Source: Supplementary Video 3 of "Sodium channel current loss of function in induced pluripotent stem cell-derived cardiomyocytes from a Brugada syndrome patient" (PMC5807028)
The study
The authors reprogram human skin fibroblasts, from a Brugada syndrome patient with a heterozygous SCN5A mutation (Nav1.5 p.R367H) and from healthy people without it, into induced pluripotent stem (iPS) cells. They differentiate these into cardiomyocytes and compare their sodium currents by patch clamp.

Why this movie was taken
It documents the cultures made with the second, monolayer-based differentiation protocol, in which near-confluent iPS cells are taken through timed medium changes (CHIR99021, then IWP2 with heparin, then insulin). This is the healthy control, iPS line 7; a companion movie shows a patient line. One panel, apparently plain transmitted light with an overall orange tint; no fluorescent marker or stain is mentioned. A text label identifying the control sheet is overlaid in at least some frames. The darker patches and other structures are not identified in the paper. Culture age, frame interval, playback speed and scale are not given.

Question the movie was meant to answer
Does the differentiated control sheet show any spontaneous movement, and if so, where and with what rhythm?

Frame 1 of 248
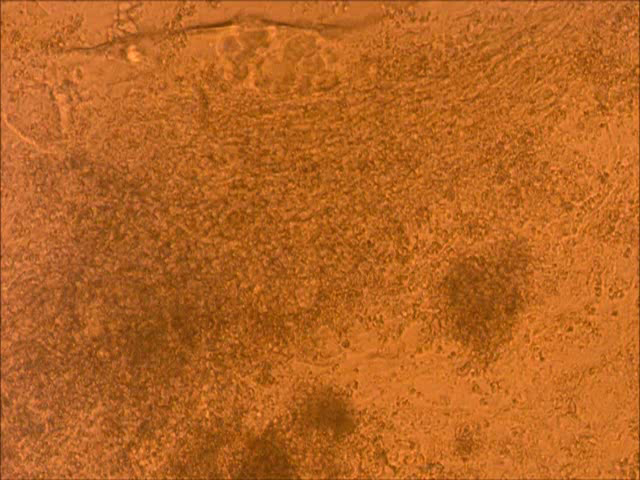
The control iPS cells here have been pushed through mesoderm by activating Wnt signalling with CHIR99021, then toward the cardiac lineage by blocking Wnt secretion with IWP2. In other cultures made this way, the product is a mixed sheet of immature cardiomyocytes and non-muscle cells. Such cardiomyocytes fire spontaneously, through membrane pacemaker currents and calcium cycling in the sarcoplasmic reticulum. Nav1.5 carries much of the fast upstroke, L-type channels admit calcium that triggers further release, and the myofilaments shorten. Gap junctions pass the depolarisation on, so coupled cells pull together. This donor lacks the R367H mutation, so the sheet serves as the reference, though beating alone would not measure sodium current.

The culture has grown into an uneven tissue. Densely packed, granular cells form a broad thick area that gives way to a thinner, flatter layer, and several compact mounds absorb or scatter enough light to look dark; they are probably multilayered cell clusters. Cells near the upper margin line up in gently curved streaks beside a fold or free edge, which suggests tension within the sheet. Without a marker, muscle cannot be told from stroma, and a single frame cannot show whether this tissue is contracted, relaxed or quiescent.

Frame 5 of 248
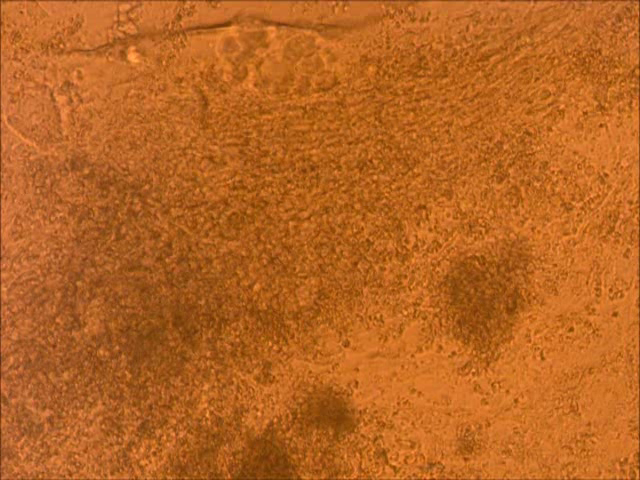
The control sheet contracts by the end of these frames, its first visible beat. Its cells hold a resting arrangement through frame 4, and at frame 5 cells on opposite sides of the thick granular area have moved toward its middle together. Cells on opposite sides come about 1–2% closer, and the centre of the thick area shrinks in area by a few percent. The aligned cells below the fold are pulled toward it as well. The displacement is small, but neighbours share a direction over the whole field, which redrawn video texture would not produce.

This is what coupled cardiomyocytes do when an action potential reaches them: calcium enters through L-type channels, triggers release from the sarcoplasmic reticulum, and cross-bridges shorten the cells almost together. The thin layer and the large mound also shift, by about half as much or less, and the middle of the fold hardly moves. They may be passive tissue dragged by the muscle, or may contain some muscle of their own. One pull does not yet give a rhythm or show where it started.

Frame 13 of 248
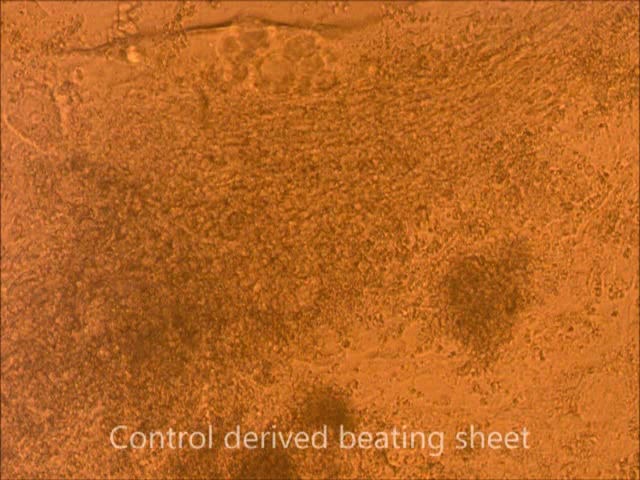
The control sheet stays contracted through this interval and has begun to let go. The cells hold their inward position until about frame 9, then move roughly a quarter of the way back and stay there. Release is uneven: the thin layer with its rounded cell and the large mound have returned about halfway, whereas the lower border of the thick area and the aligned cells below the fold keep about 90% of their displacement.

Relaxation is therefore beginning, as calcium is pumped back into the sarcoplasmic reticulum and cross-bridges detach, but dense muscle is still holding tension. The earlier return of the thin layer could mean earlier activation there, faster calcium reuptake, or simply elastic tissue pulling back against muscle that is still shortened. The title fading in calls this a "beating sheet", which agrees with a pull in progress. Each camera picture is held for about five frames, so the exact moment of release cannot be timed more finely.

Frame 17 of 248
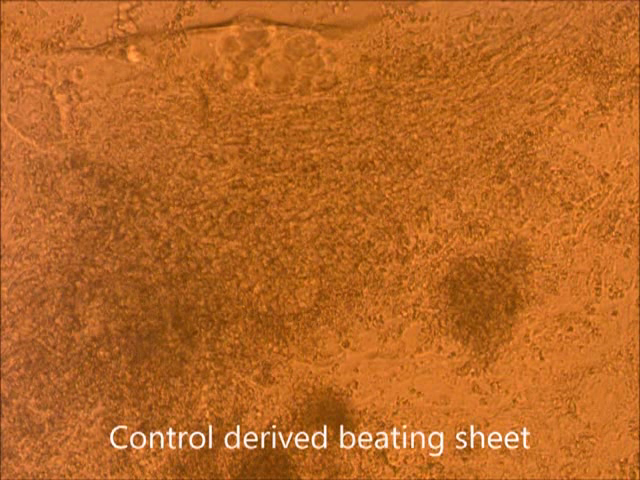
The first beat ends here. The cells of the thick granular area stay partly drawn in until frame 16 and then, at frame 17, return to within measurement error of where they started. The aligned cells below the fold, the large mound and the rounded cell on the thin layer move back with them. The abrupt change in the dense tissue's grain is this recoil and not the onset of a contraction.

For the cells to lengthen again, cytosolic calcium must have fallen enough to leave troponin, as it is pumped into the sarcoplasmic reticulum and extruded by sodium-calcium exchange. Elastic elements, including the adherent layer stretched beside the muscle, then restore length. The return to the starting geometry separates a beat from drift, detachment or lasting contracture. From first displacement to recoil took about 12 frames; one beat gives no rhythm and no origin.

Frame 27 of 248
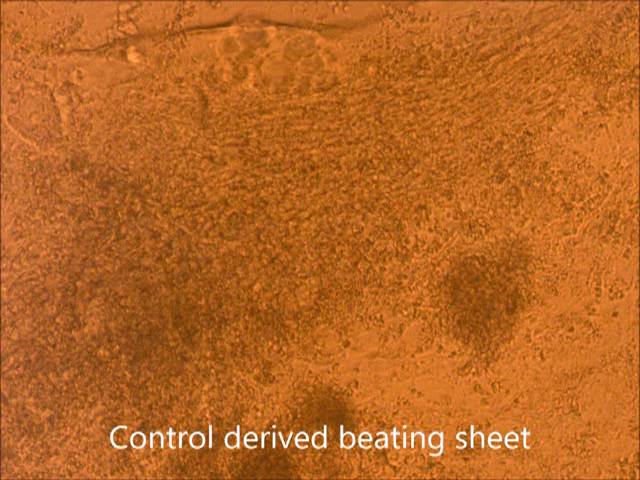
The sheet rests and then beats a second time. Its cells stay at their relaxed positions for about ten frames after the recoil, then at frame 27 the thick granular area is drawn inward again, reaching the same displacement as in the first beat. The aligned cells below the fold move toward it, and the large mound and the rounded cell on the thin layer shift as they did before.

The quiet stretch is diastole, when calcium is low and pacemaker currents, with spontaneous calcium release, probably carry the membrane back to threshold. That the same cells follow the same paths twice suggests a fixed mechanical layout, with muscle in the thick area pulling on anchored neighbours. The two onsets are about 22 frames apart. Because each camera picture is held for about five frames, that spacing could be off by several frames, and two beats do not yet establish regularity.

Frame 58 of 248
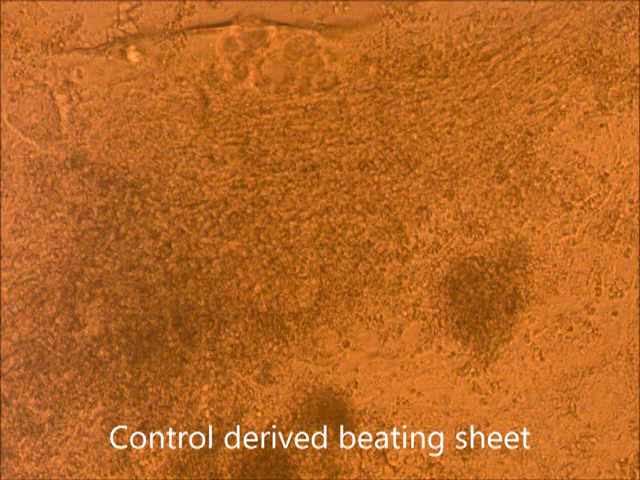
The sheet relaxes from its second beat and completes most of a third. The thick area's cells recoil at about frame 33, rest by frame 38, move halfway inward at frame 43, reach full displacement at frame 49 and have returned about four fifths of the way by frame 54, where they stand at the end. The oval outline within the dense tissue travels with its neighbours, so it is part of the contracting tissue rather than a fixed blemish.

The third beat is caught partway up, which shows its order. At the halfway stage the large mound and the thin layer around the rounded cell have already made about 65–70% of their movement, but the aligned cells below the fold only about 40%. Activation could be spreading from the mound's side toward the aligned band through gap junctions, or compliant tissue may simply yield sooner. Successive onsets at frames 5, 27 and 43 suggest repeated, roughly periodic firing, within the coarse timing of the held pictures.

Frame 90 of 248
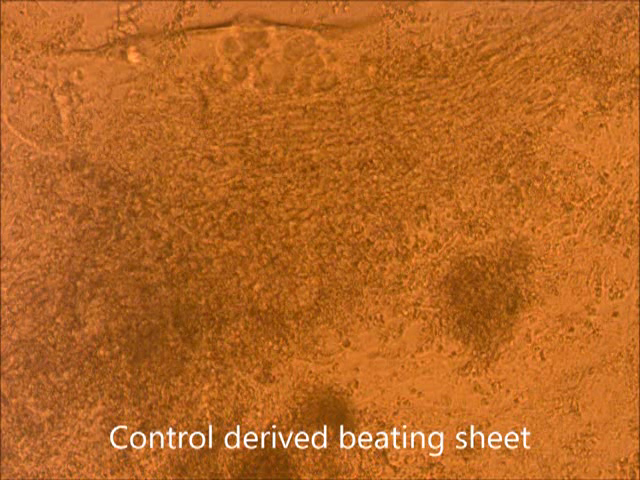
The sheet makes a fourth beat, rests, and is starting a fifth at the end. The cells reach their resting positions at about frame 60, move inward from frame 65, are mostly back by frame 75 and lie still from frame 80 until they are drawn fully inward at frame 90. The streaked grain and fainter oval at the end are therefore the look of contracted tissue.

The fourth beat seems to reach only about three quarters of the usual displacement, but its crest was probably missed between pictures. The thin layer and large mound move outward between the two pictures taken at its height, while the dense muscle and aligned cells are still moving inward. That crossing supports a real lag across the sheet, with the mound's side ahead. It could reflect spreading activation, different calcium kinetics, or stiff muscle stretching softer tissue. The onset gap of about 25 frames, after a shorter one of 22, is within what the held pictures can blur, so it does not show an irregular rhythm.

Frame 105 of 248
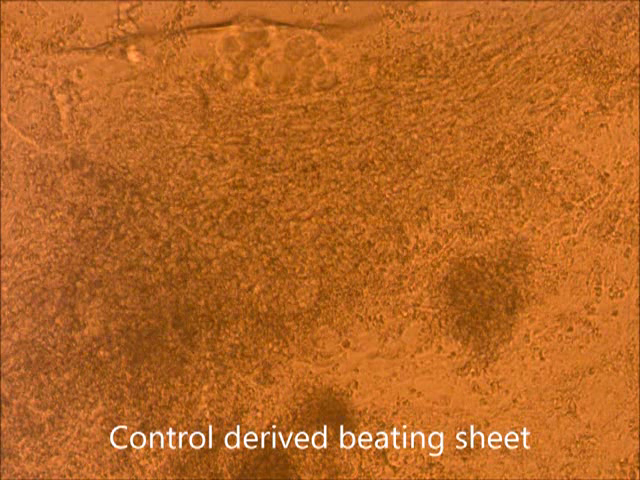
The fifth beat runs its course. The thick area's cells stay fully drawn in until about frame 95, give back roughly a fifth of their displacement, and are at rest from frame 101 to the end. The return from streaked to granular texture and the clearer oval outline accompany this recoil, as the cells regain their relaxed shape.

Relaxation again starts unevenly. At its first stage the large mound, the rounded cell on the thin layer and the blister-like compartments under the fold have come back by about 40%, but the dense lower border and aligned cells by only about 10%. Calcium may leave troponin later in the thicker muscle, or that muscle may have been activated later; movement alone cannot tell these apart. All parts reach the same resting positions, so calcium removal and elastic recoil restore the sheet completely, with no residual shortening that would suggest contracture.

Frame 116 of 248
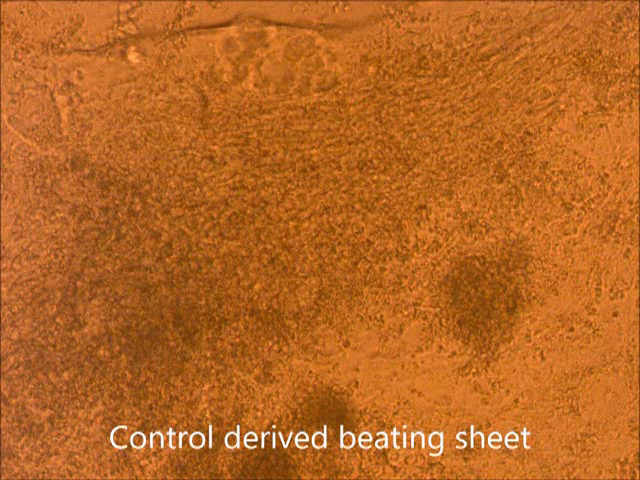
The sheet rests and then makes its sixth beat. Cells of the thick area keep their relaxed positions until frame 111 and are fully drawn in at frame 112, where they remain to the end. The aligned cells below the fold come toward the dense tissue, the large mound and the rounded cell on the thin layer shift a shorter way, and the smeared, streaked grain marks the contracted state.

Rest to full shortening takes no more than one held picture here, about five frames, whereas earlier recoils were spread over two or more. A quick rise and slower release fit cardiac twitches, because calcium release from the sarcoplasmic reticulum outpaces the pumps that take it back. The whole field moves within that one picture, so any conduction delay across it is short compared with the beat. The onset comes about 22 frames after the fifth, in keeping with a repeating pacemaker.

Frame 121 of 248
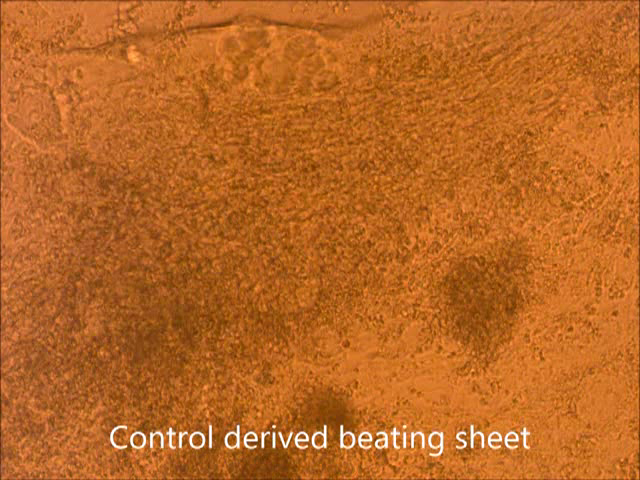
The sheet relaxes from its sixth beat. At frame 117 the cells of the thick area spring back about four fifths of the way to rest and hold there to the end, which is why the grain re-forms and the oval outline clears. The large mound is almost home, while the lower border of the thick area still keeps about 30% of its displacement.

Most cross-bridges must therefore have detached within about one camera picture, leaving a slower tail in the dense muscle, where calcium may be cleared last or where neighbouring cells still share some tension. In other iPS-derived cardiomyocytes studied by video, relaxation generally takes longer than contraction (PMC3984432), and this tail agrees with that. The release comes about five frames after the full contraction was first seen, so this is a twitch and not a sustained contracture.

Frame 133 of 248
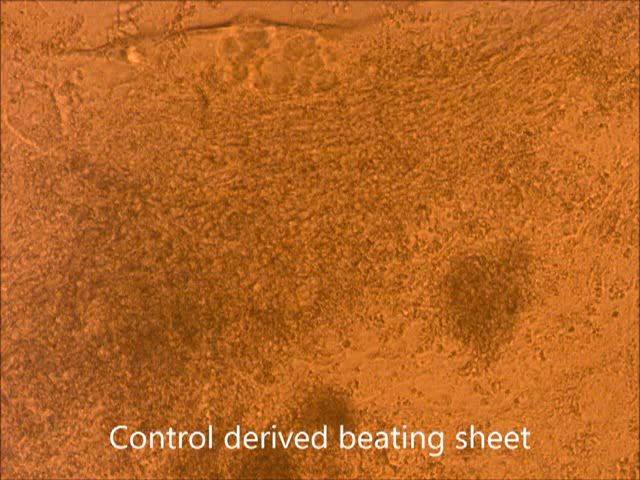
The sheet makes its seventh beat. The cells settle at rest at about frame 122, go halfway inward at frame 127 and are fully contracted at frame 133. The abrupt sharpening in the last frame is the second half of this shortening, with cells on opposite sides of the thick area brought closer together.

The halfway stage again catches the order of movement. The thin layer around the rounded cell is almost fully displaced and the large mound is at about 80%, whereas the aligned cells below the fold have gone less than 40% of their way. The same sequence in several beats suggests that one side of the sheet is activated first and the depolarisation passes through gap junctions toward the aligned band. It is not proof of a pacemaker site: in other iPS-derived cardiac sheets, contraction did not necessarily start in the order of electrical excitation (PMC7511828). The onset is about 15 frames after the sixth, near the short end of the spread that held pictures allow.

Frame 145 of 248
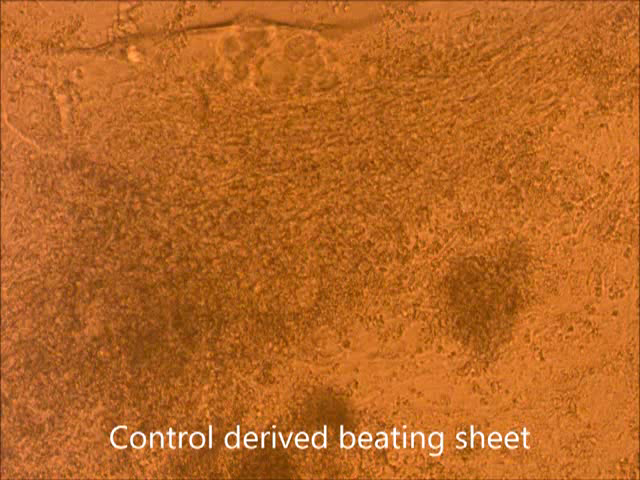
The seventh beat ends in this interval. The thick area's cells stay fully drawn in until about frame 137, then recoil by about four fifths and remain slightly displaced to the end. The large mound is virtually at rest, while the dense muscle keeps about 30% of its shortening, the same late tail as after the sixth beat. The loss of crispness is therefore accompanied by real outward movement.

As calcium falls, troponin switches the thin filaments off and stored elastic strain lengthens the cells. Along part of its margin the thin layer beside the thick area is stretched during contraction, so it probably contributes some of this restoring force. The recurring tail suggests that the last muscle to relax lies in the dense tissue. Neither membrane voltage nor calcium is reported here, and in other work iPS-derived cardiac sheets lacking Nav1.5 beat spontaneously at about the same rate as controls (PMC8387439), so this contraction says little about sodium current.

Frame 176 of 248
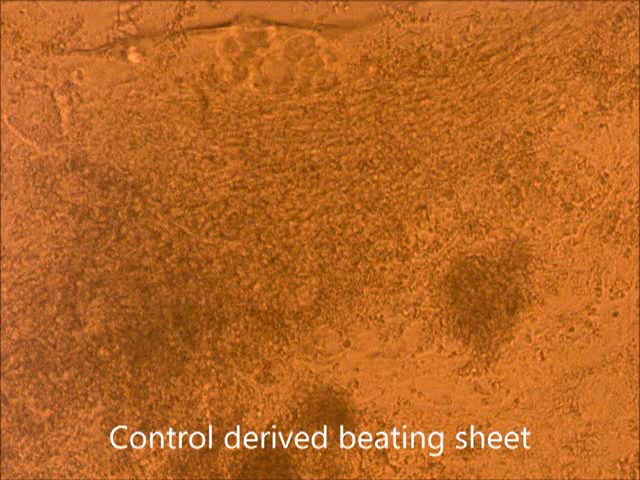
The sheet rests, completes an eighth beat, rests again and is in the middle of a ninth. Cells of the thick area are relaxed from about frame 146, move inward at frames 151 and 156, are mostly back at frame 161, rest from frame 167 and are fully drawn in from frame 173. The blister-like compartments under the fold are tugged toward the thick area too, by about a third as much as the fastest-moving muscle, so they yield to the beat without leading it.

In the eighth beat the thin layer and large mound are already withdrawing while the dense muscle and aligned cells go on shortening, so its crest probably fell between pictures and its smaller size need not mean weaker force. The lag keeps the mound's side ahead. Beats now recur about every 21 frames on average. In other iPS-derived cardiomyocytes, shortening and relaxation take a few hundred milliseconds each (PMC3984432), but with no frame interval given, this spacing cannot be turned into a rate.

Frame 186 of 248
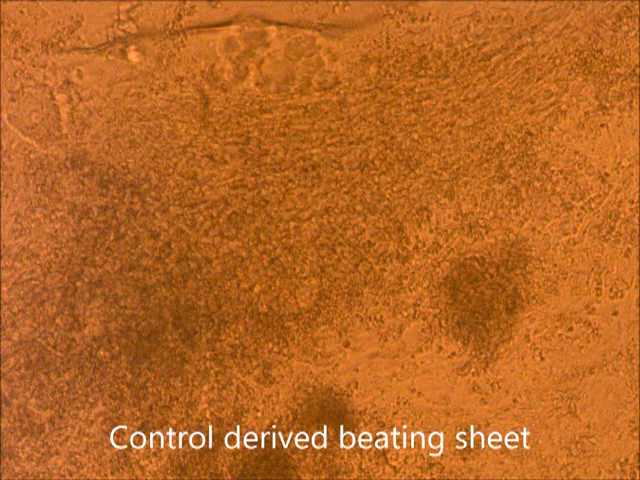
The ninth beat relaxes. The thick area's cells are still fully contracted at the start, give back about a quarter of their displacement at frame 178 and return to rest at frame 183. The grain that re-forms at that point and then holds is the relaxed pattern, reached by cells moving outward together. The large mound and the rounded cell on the thin layer come back with them.

The sheet has therefore spent roughly ten frames displaced, about half of the usual spacing between beats, before calcium reuptake and elastic recoil restored its length. The oval outline regains both its clarity and its resting place. It is carried with each pull and reappears unchanged, so it is probably a lasting feature such as a small cavity or cell cluster in the contracting tissue. Its loss of clarity in contraction fits tilting or thickening of the cells around it, although focus could add to that.

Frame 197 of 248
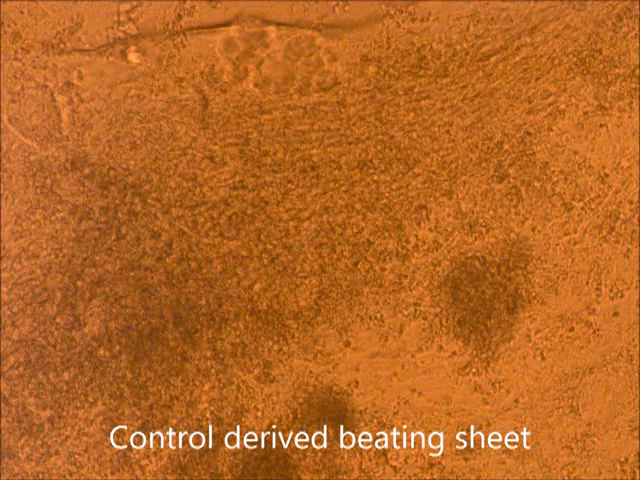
The sheet finishes its rest and makes a tenth beat. The cells of the thick area hold their relaxed places until frame 193 and are fully drawn in at frame 194, where they stay to the end. The softer grain and fainter oval are the contracted state. The large mound and the rounded cell on the thin layer shift at the same time, as do the aligned cells below the fold.

About ten frames of rest preceded this pull, a diastole in which the membrane was probably drifting back to threshold and the sarcoplasmic reticulum refilling. The displacement is as large as in the first fully sampled beat, so neither fatigue nor progressive detachment is evident. The onset comes about 21 frames after the ninth, which keeps the rhythm steady within the five-frame picture hold. Because all parts went from rest to full displacement within one picture, this beat adds nothing about which region leads.

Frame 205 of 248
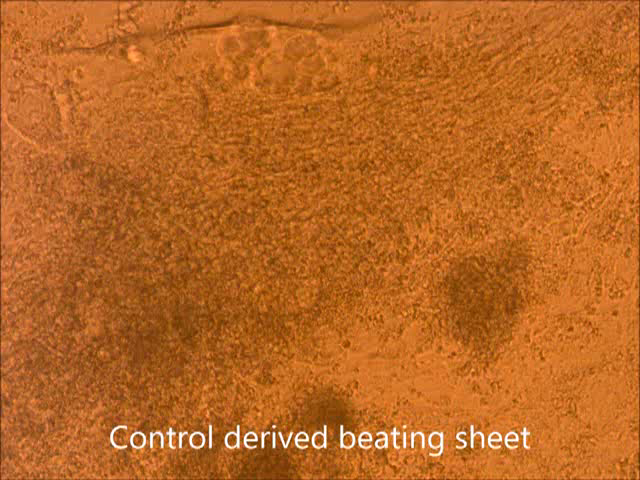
The tenth beat relaxes. The thick area's cells spring about four fifths of the way back at frame 199 and reach rest at about frame 204, when their grain re-forms. The blister-like compartments under the fold look more sharply bounded because they, too, are back in their resting position. The rounded cell on the thin layer and the dense muscle lag slightly behind the large mound on this return.

Tissue of different thickness changes together because it is mechanically linked: as calcium is taken up and cross-bridges let go, the pull on the mound, thin layer and compartments is released as one event. The contracted phase lasted only about five frames here, compared with about ten in the beat before. That difference probably reflects when the held pictures fell within the twitch, since a brief half-contracted stage would go unrecorded.

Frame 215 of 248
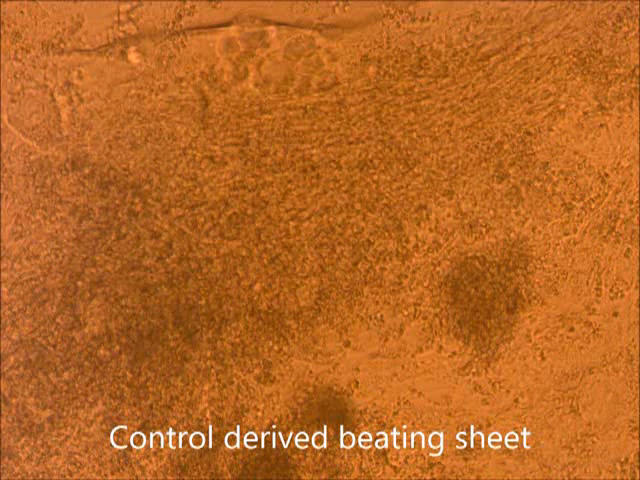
The sheet makes its eleventh beat. Its cells rest until frame 209, move about halfway inward at frame 210 and are fully contracted at frame 215, the streaked, oval-faint state seen at earlier crests. This repeated appearance is not only texture: the cells of the thick area are displaced along the same paths each time.

The rise is again caught partway, and the lag is clear. The rounded cell on the thin layer and the large mound have made about 85–90% of their movement, the dense muscle about half, and the aligned cells below the fold only about 20%. A wave of activation from the mound's side toward the aligned band would give this order. Early stretch of compliant tissue, followed by stiffer muscle taking up tension, could also do so. The onset is about 16 frames after the tenth, within the spread imposed by the held pictures, so I would not call it a premature beat.

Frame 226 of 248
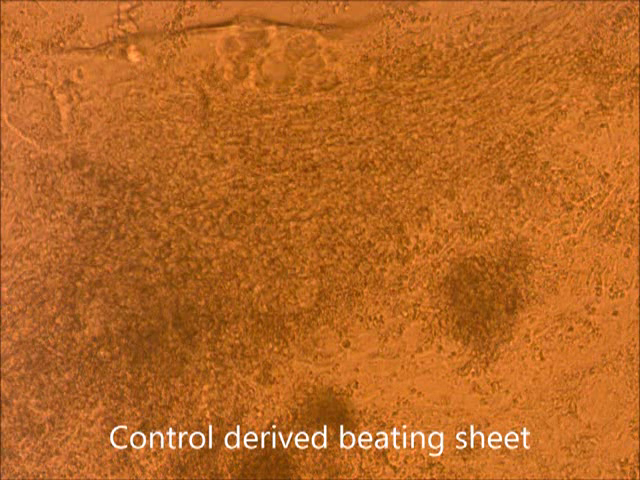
The eleventh beat relaxes. The thick area's cells remain fully drawn in until about frame 219, recoil by roughly three quarters at frame 220 and are back at rest at frame 226. The small redrawing of the grain, with some remaining streaks, goes with this outward movement. The aligned cells below the fold lose most of their displacement first, while the dense muscle still holds over a third of its own.

This is the recoil expected after a calcium-driven twitch, as reuptake by the sarcoplasmic reticulum ends cross-bridge cycling and the stretched surround pulls the cells out again. Here the dense muscle, rather than the late-starting aligned band, is the last to lengthen. The band may therefore shorten for less time, or be dragged passively for part of the beat. The final positions match the earlier rests, so the sheet stays attached and relaxes fully between beats.

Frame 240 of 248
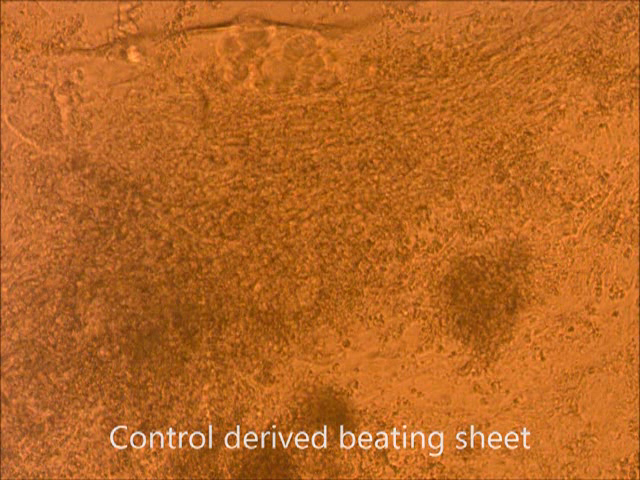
The sheet makes its twelfth beat and is still contracted at the end. The cells rest until frame 230, move inward at frame 231 and reach about three quarters of full displacement at frame 236, where they stay. The blister-like compartments under the fold are tugged only slightly this time, so their sharper outlines probably owe as much to focus or video quality as to the pull.

Between the two contracted pictures the large mound and the rounded cell on the thin layer begin to move back, while the dense muscle and the aligned cells below the fold continue inward. As in the fourth and eighth beats, the true crest probably fell between them, so the smaller displacement is no evidence of failing force. The authors' word "beating" is borne out: twelve pulls have now recurred about every 20–21 frames. Such activity shows excitable, coupled muscle, but does not measure sodium current.

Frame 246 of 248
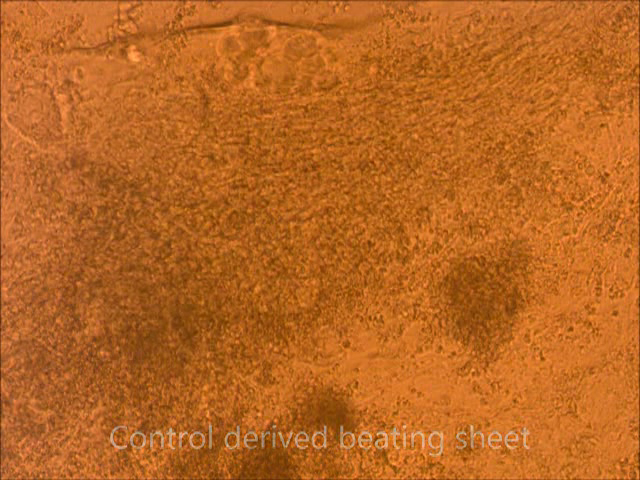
The twelfth beat relaxes. At frame 241 the thick area's cells recoil by about three quarters, and at frame 246 they are back at rest. The aligned cells below the fold and the large mound return as well, while the rounded cell on the thin layer keeps a slight offset. The slight softening of the grain goes with this movement.

The movie's question can now be answered: the control sheet contracts spontaneously, repeatedly and together over nearly the whole field, with the strongest shortening in the thick granular area. The beats are evenly spaced as far as the held pictures allow. Calcium must be released and removed in each cycle for the muscle to shorten and lengthen like this, although it is not imaged. The rhythm says nothing direct about Nav1.5, because iPS-derived sheets lacking that channel still beat at a similar rate (PMC8387439); what they lose is upstroke speed and conduction velocity, which need electrical recording.

